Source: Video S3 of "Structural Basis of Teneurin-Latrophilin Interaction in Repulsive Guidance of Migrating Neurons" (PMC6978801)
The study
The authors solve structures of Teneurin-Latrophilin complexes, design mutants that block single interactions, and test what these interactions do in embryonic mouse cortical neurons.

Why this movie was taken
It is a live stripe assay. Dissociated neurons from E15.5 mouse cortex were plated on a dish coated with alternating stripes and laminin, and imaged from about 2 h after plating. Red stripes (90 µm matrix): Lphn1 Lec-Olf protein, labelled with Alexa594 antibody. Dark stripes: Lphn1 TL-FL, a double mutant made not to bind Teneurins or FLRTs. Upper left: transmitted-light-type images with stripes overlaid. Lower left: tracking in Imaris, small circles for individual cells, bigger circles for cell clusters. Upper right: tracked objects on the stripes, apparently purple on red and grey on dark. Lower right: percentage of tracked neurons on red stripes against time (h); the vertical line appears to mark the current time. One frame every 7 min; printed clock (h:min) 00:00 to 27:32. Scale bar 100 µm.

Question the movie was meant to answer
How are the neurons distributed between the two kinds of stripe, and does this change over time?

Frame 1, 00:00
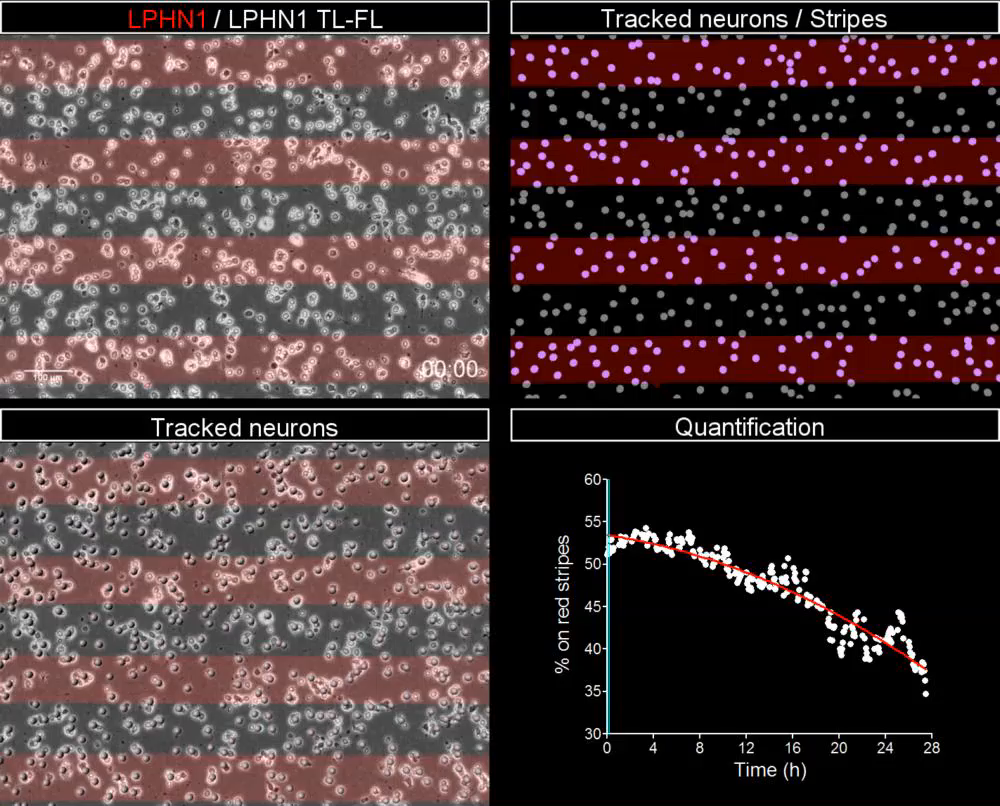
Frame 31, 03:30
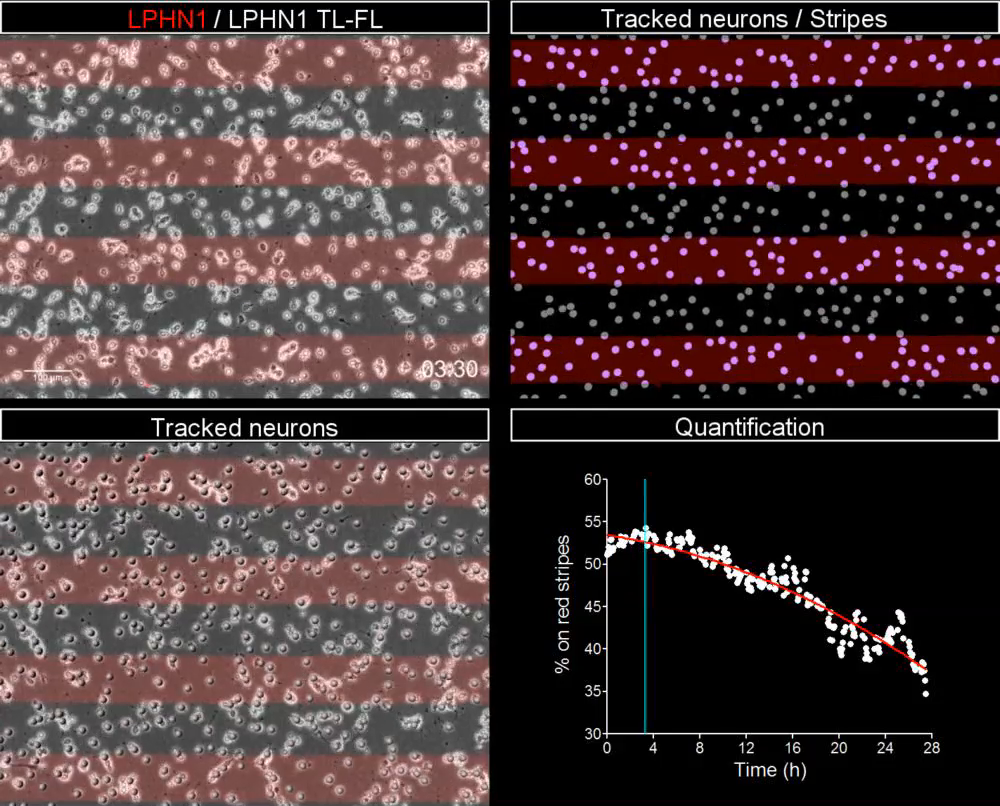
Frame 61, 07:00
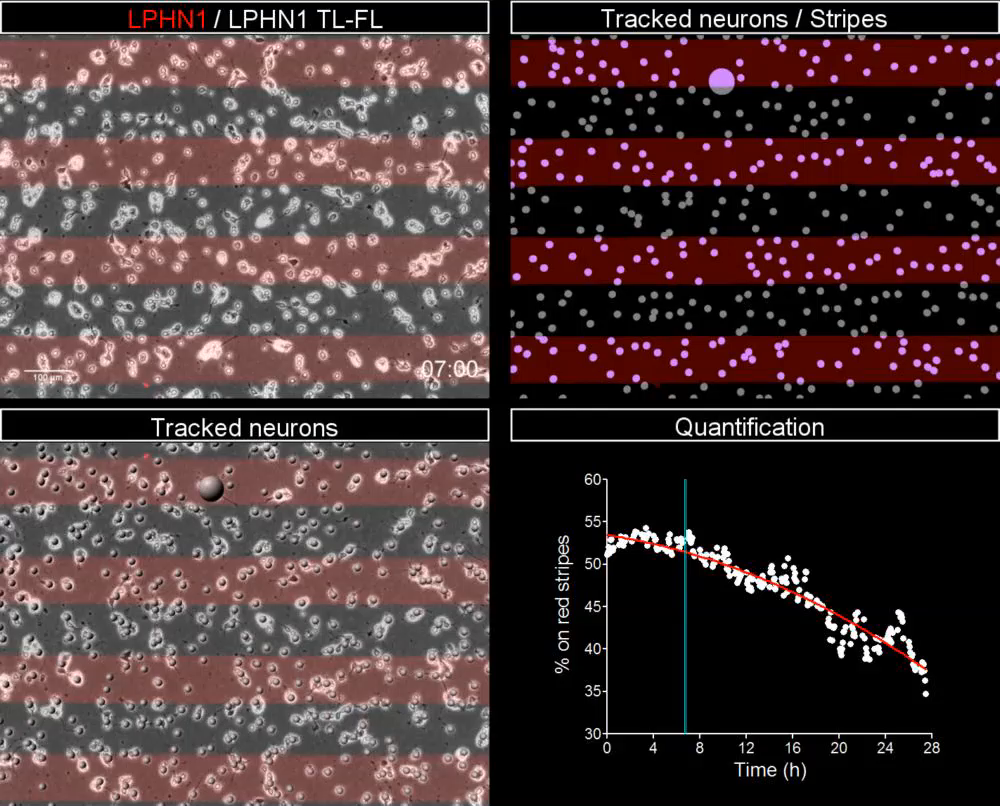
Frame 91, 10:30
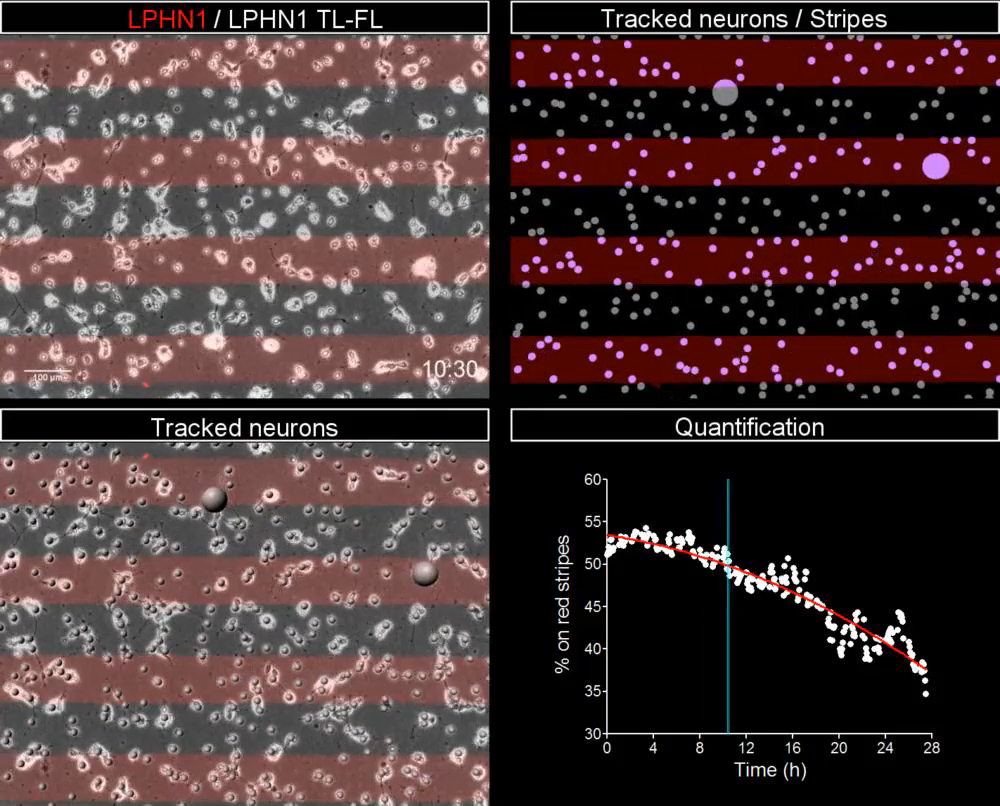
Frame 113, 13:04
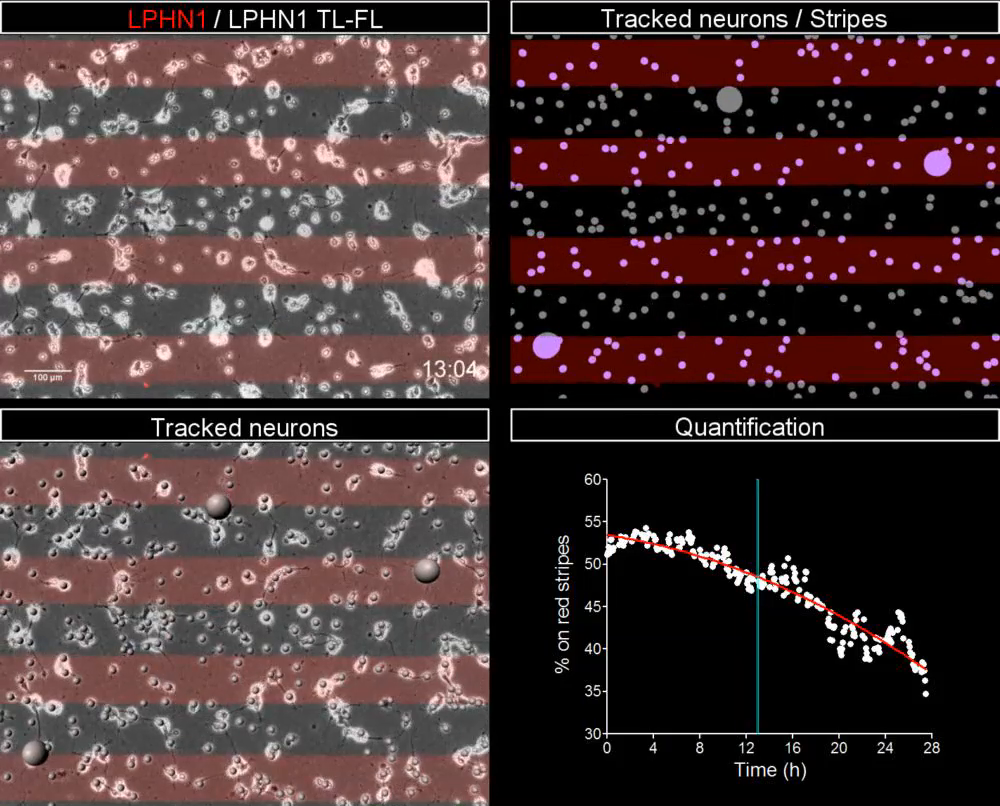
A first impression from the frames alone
Plotted shares appear to be scored against stripes displaced from the cells' real stripes. From the notes: mirrored positions are overlaid on unmirrored stripes, moving borders by about 27 µm, and the plotted values fit that arrangement best, with each cluster weighted as several cells. In the contact sheets a cluster that still lies on a wild-type stripe in the image changes class in the tracked panel. Inference: direction survives, because phase-bright area also falls, but the size, the mid-course plateau and the final drop may be altered. It may be a display error only, so it needs the source data.

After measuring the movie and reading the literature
Plotted stripe shares used upside-down cell positions
In this movie the tracked neurons are laid upside down over stripes that were not turned, so about a quarter of them sit on the wrong stripe; the plotted curve most likely follows that mismatch, but the overall shift away from the Latrophilin stripes remains when it is undone.

Cortical neurons on alternating stripes of wild-type and non-binding Latrophilin-1 gather into clusters over a day, and the movie's curve shows fewer on wild-type stripes with time. Was that curve scored against the right stripes?

The source coordinates are not available, so the answer has a seen part and an inferred part. Seen: in 119 of 119 frames tested, the tracked positions are upside down relative to the original image, while the stripe layer beneath them is not, as a red speck shows. The stripes are nearly symmetric, so the panel looks plausible, but its borders are off by 11-12 pixels, about 24 µm, and 23-30% of single objects change class.

Inferred: the plot was made from that panel. Circle area on the displayed stripes is closer to the plotted dots at 122 of 189 times, and area on turned stripes at 47 (mean errors 0.46 and 1.04 points). Circles redrawn at fixed size do not separate the two in raw error, because of a constant bias; with that removed, all three measures favour the displayed stripes, and in all three the short-term ups and downs correlate best at the displayed position. The legend says these stripes were used. I put this at about 88%. How the flip arose is untested.

What changes? Direction survives in area terms: 9.5 points down on turned stripes rather than 11.9, and phase-bright area, which needs no tracking, goes from 51 to 40%. Red fills 52% of the field, so neurons start near neutral. The drop in the last three hours shrinks from 4.4 points to 1.6, and the 14-17 h level falls by two. In the last frame 2 of 16 clusters change class, one of them on a border. The last two plotted points are reproduced by no version.

Counted singly on turned stripes, objects lean away from red near 19-23 h (76 of 183, then 54 of 126 on red), but 52 of 104 are on red at the end. Clusters are 10 of 16 on mutant stripes then, which chance could give (p 0.18). This is one field without replication; it is no biological finding.

None of the three other movies opened shows a comparable mismatch, and none has such a plot. Figure 5B, a separate fixed assay, supports repulsion. Figure 5 and Figure S5 do not replot this curve, and I found no correction. The finding is an analysis artefact in one supplementary video, unreported in what I read, with modest consequence for the paper's conclusion.

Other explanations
1. Display error only, plot made from correctly registered data (about 9%). For: no source data; raw rendered-circle errors do not separate the two. Against: bias-removed error in 3 of 3 measures, correlation peak at 0 px in 3 of 3, legend wording.
2. Upper-right stripes are right and both image panels carry a mis-turned stripe layer (about 3%). For: phase-bright share is lowest at +4 to +8 px from the image's stripes and displayed-area decline is largest at +2 px, so cell behaviour does not pick the image registration. Against: both image panels agree including the speck, and in frame 1 the speck lies on a phase ring (one landmark, weak). Late clusters centre 48-49 px from red centre, mid-dark on the image's stripes, but about 16 clusters at amplitude 0.16-0.25 are not decisive.
3. Stage drift: 8 of 8 intervals show zero shift, excluded to 1 px.
4. Each object counted once: the curve would end near 48%, not 38%; excluded as the plotted measure.

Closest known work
Nearest opened: PMC6978801 (source). Same: red share falls over time. Differs: the mirrored registration and area weighting are not reported there. PMC4396693 (Jackson 2015, passages opened): cortical neurons repelled by Lphn3 stripes; related biology, not this scoring problem. PMC13269823 (Nat Commun 2026, passages opened): stripe assay with Ten4 and an automated pipeline; cites the 2020 repulsion result, and the passages seen mention no correction. PMC7735170 (abstract opening only): a different stripe method. Searches for an erratum and for stripe misregistration returned nothing relevant, within PubMed Central only. What is left as new is a data-handling error in one panel, not biology.

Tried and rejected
A single brightness threshold biased the red share by about 6 points because purple circles are brighter; on it, turned stripes fitted better (2.29 vs 5.67) and its best offset was +18 px. Rejected because the bias is understood; replaced by background-specific thresholds and rendered circles. Raw rendered-circle errors tie, and at radius 4.2 slightly favour turned stripes. By thirds, the rendered circles favour turned stripes in the first third (0.64 vs 0.78; 0.62 vs 0.79) and, at radius 4.2, in the last third (1.09 vs 1.27); the image measure favours displayed in all three thirds. Choosing the registration that maximises avoidance did not discriminate. One combined check returned no output and was rerun in two parts.

